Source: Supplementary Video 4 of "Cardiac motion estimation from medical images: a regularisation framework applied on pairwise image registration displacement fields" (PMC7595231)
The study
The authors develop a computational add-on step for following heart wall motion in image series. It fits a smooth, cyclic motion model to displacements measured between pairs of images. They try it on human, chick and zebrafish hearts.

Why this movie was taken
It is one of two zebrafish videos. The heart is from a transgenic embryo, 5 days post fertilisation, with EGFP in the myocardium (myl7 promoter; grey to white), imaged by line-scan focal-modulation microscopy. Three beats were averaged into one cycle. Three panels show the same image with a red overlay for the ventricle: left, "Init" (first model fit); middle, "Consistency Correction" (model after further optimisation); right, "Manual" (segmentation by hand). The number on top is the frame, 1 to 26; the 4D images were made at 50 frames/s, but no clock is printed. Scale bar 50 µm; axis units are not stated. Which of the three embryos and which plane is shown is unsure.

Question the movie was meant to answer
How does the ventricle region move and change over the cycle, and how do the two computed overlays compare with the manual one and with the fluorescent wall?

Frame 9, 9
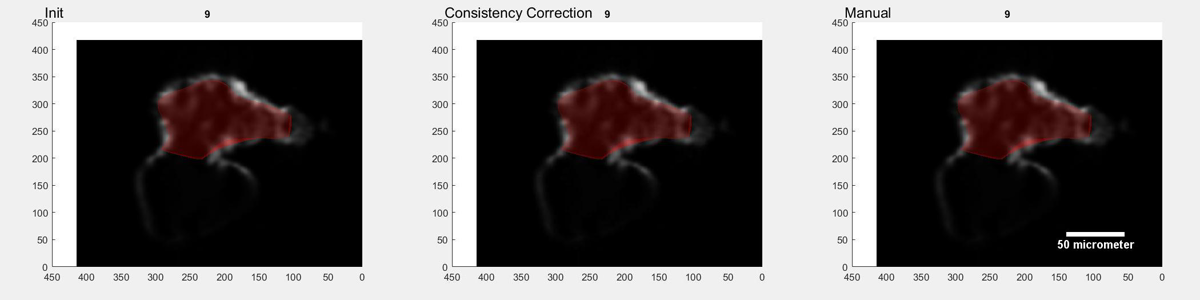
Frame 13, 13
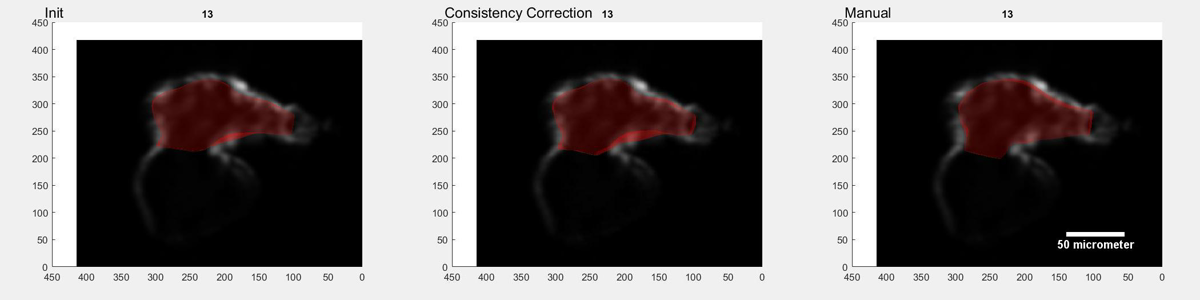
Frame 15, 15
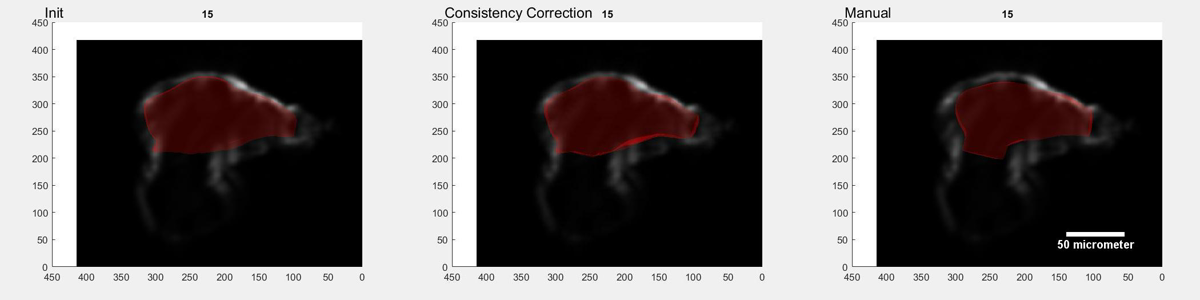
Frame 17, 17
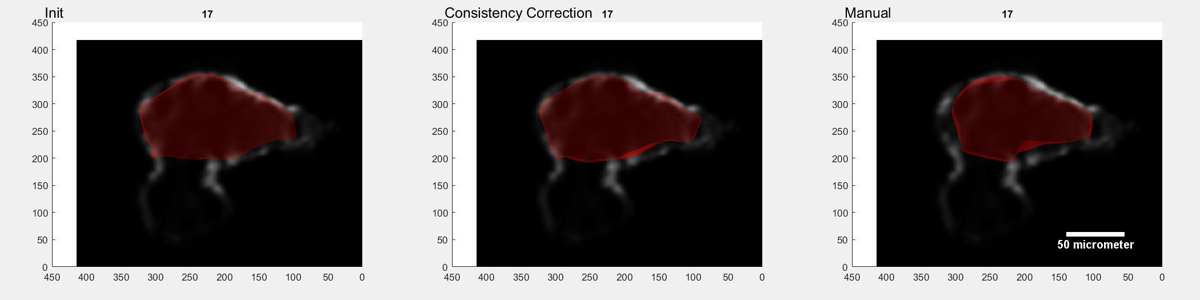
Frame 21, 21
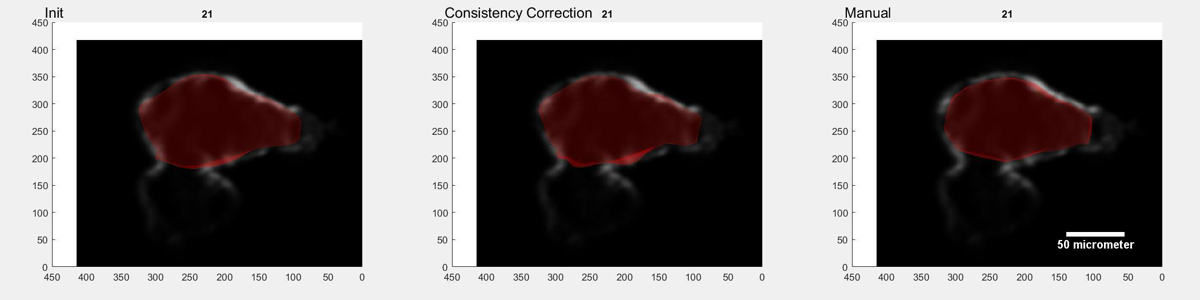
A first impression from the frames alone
The bright wall patch does not retrace its path: outer-wall shortening of the body is concentrated at the start of systole, while later systole looks more like translation. Seen: while the rounded end moves outward (about 12-17), the bright patch hardly moves, so the wall between them lengthens. In 21-24 the rounded end stays still and the patch jumps back about 10 µm, becoming compact and bright. From 1 to 9 the rounded end and patch then travel toward the outlet largely together (roughly 14 and 11 µm), so the segment between them shortens little. Position of the patch against the rounded end therefore traces a loop rather than a line. Inference: either the body wall shortens early and the chamber is then pulled toward the outlet by other walls, or the heart twists or tilts at systolic onset. The background model assumes cyclic motion but does not explain this ordering. A patch that smears at 20-22 could also be replaced by different tissue entering the plane.

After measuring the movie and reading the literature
Beating ventricle slides back as contraction begins
In one averaged heartbeat of one zebrafish larva, a bright patch of ventricle wall takes a different path out and back, probably because the ventricle shifts as contraction begins as well as shortening; wall shortening itself is spread over most of the contraction.

The deciding test cannot be run here: tracking nuclei in the 4D stacks of all three embryos with rigid motion removed. Everything below concerns one heart and one averaged cycle, with no independent repeat.

The first reader saw that the brightest patch of outer ventricular wall does not retrace its path, and read this as early shortening followed by something like translation. The path is real. The reading is partly right.

During filling (12-17) the rounded end moves out about 15 µm while the patch stays. At 21-24 the patch returns 10 µm and the rounded end moves 3.5. From 1 to 9 they move 12 and 16 µm toward the outlet. Optical flow shows the same, with closure errors up to 4.5 µm. The patch does not return alone: mid-wall moves about half as far, and the valve corner and lower outlet shift too.

Shortening between rounded end and patch is fastest at 21-24, about 40% of its total, but goes on until about frame 5; from 5 to 9 this segment does move without shortening. Over the whole wall, strain is only 25% complete by 24 and falls until about 7, while the wall shifts 5 µm toward the rounded end and then 11 µm toward the outlet. Taking that shift out removes roughly 60% of the loop, by hand calculation; about 40% remains. So displacement is probably the larger part, not the whole. The outlet segment shortens later than the body, by 2.5 to 5 frames depending on the measure.

Video 5 matches an orthogonal slice of the same heart, crossing at the patch's systolic position (r=0.95). A gap in the wall drifts in depth to beside the main plane as the patch smears. I infer through-plane tilt or shift, but an oblique edge could mimic it. Tissue entering the plane therefore remains a live rival: one small wall peak near 183 px stays put. Against it, the patch passes through intermediate positions. In-plane rotation is about zero at 21-24. Beat averaging blurs the timing but cannot make two positions that are each held for several frames.

The paper reports overlap, error and volume only. The nearest known result is that calcium activation at 100 hpf ends, slowed, at the outflow tract, so body before outlet is expected; regional wall velocities are also published. What is left as new is a landmark's loop in one heart: a modest case of known regional contraction plus heart movement.

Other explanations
1. Early shortening of the outer body wall, then passive towing toward the outlet (the reader's first reading): about 10%. For: the body segment shortens fastest in 21-24 (39-42% of its total), and in 5-9 moves without shortening. Against: more than half of its shortening comes between 24 and 5, and whole-wall strain is only 25% done by 24. Towing by other walls is untested.
2. Different tissue entering the plane at 22-24: about 15% as main cause. For: in Video 5 two bright pieces at different depths merge at 19-24; a peak near 183 px stays put while the patch moves, and weak peaks at 173 and 202 vanish; pattern correlation at the outlet is only 0.47. Against: the patch passes 160, 154, 150, 148; valve corner moves -10 px and lower outlet about -7 px as well.
3. Phase jitter or three-beat averaging: about 10% as main cause. For: smear at 22, double walls at 13-15. Against: the two patch positions are each held for several frames (16-21, 24-2), so blur can change timing but cannot create both.
4. Whole-image drift: excluded as sole cause, because regions move by different amounts and the cycle closes.

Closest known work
Nearest: PMC2430899 (Chi 2008, opened): at 100 hpf ventricular calcium activation goes from trabeculae and outer curvature to base and ends, slowed, at the outflow tract. Same: body before outlet. Differs: calcium, not wall length or path.
PMC8284633 (opened): wall velocity of four ventricular segments; contraction more prominent near the apex, relaxation in other segments. Same: contraction and relaxation differ by region. Differs: no wall path loop or translation-strain split in the passages read.
PMC13312083 (opened): nuclei tracking at 4-6 dpf, area ratio higher near outflow; uses local coordinates against rotation and mentions torsion. Differs: no ordering in passages read.
PMC9203006 (opened; zebrafish trabeculae): separates translation from deformation in flow simulations.
PMC8771564 (opened): loop of calcium against shortening, other variables.
PMC10283270 (opened), PMC5679653, PMC3751826: displacement or boundary motion, no such path in passages read.
Left as new: only the path loop of an outer-wall landmark and its approximate split into translation and strain, in one heart.

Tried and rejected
Ridge arc length (failed in 21-26). Blend fit of frame 22: cannot tell jitter from smooth motion. Deep-wall z pattern shift across 18-21: best shift at the search limit. Pattern match at the outlet shoulder: ambiguous (+8 or -13 px for 16 to 25). Manual overlay as motion reference: its outlet edge stays at 214-216 px, so the Consistency Correction area was used, which is itself a fit; with Manual area the body segment's loop was larger (0.58 against 0.42), which goes against a simple link of shortening to area. My first wording that shortening is 'steady' and that the title is 'nearly reversed' was too strong for the body segment and is withdrawn. Seven literature searches found no wall-path loop; only open papers were reachable.

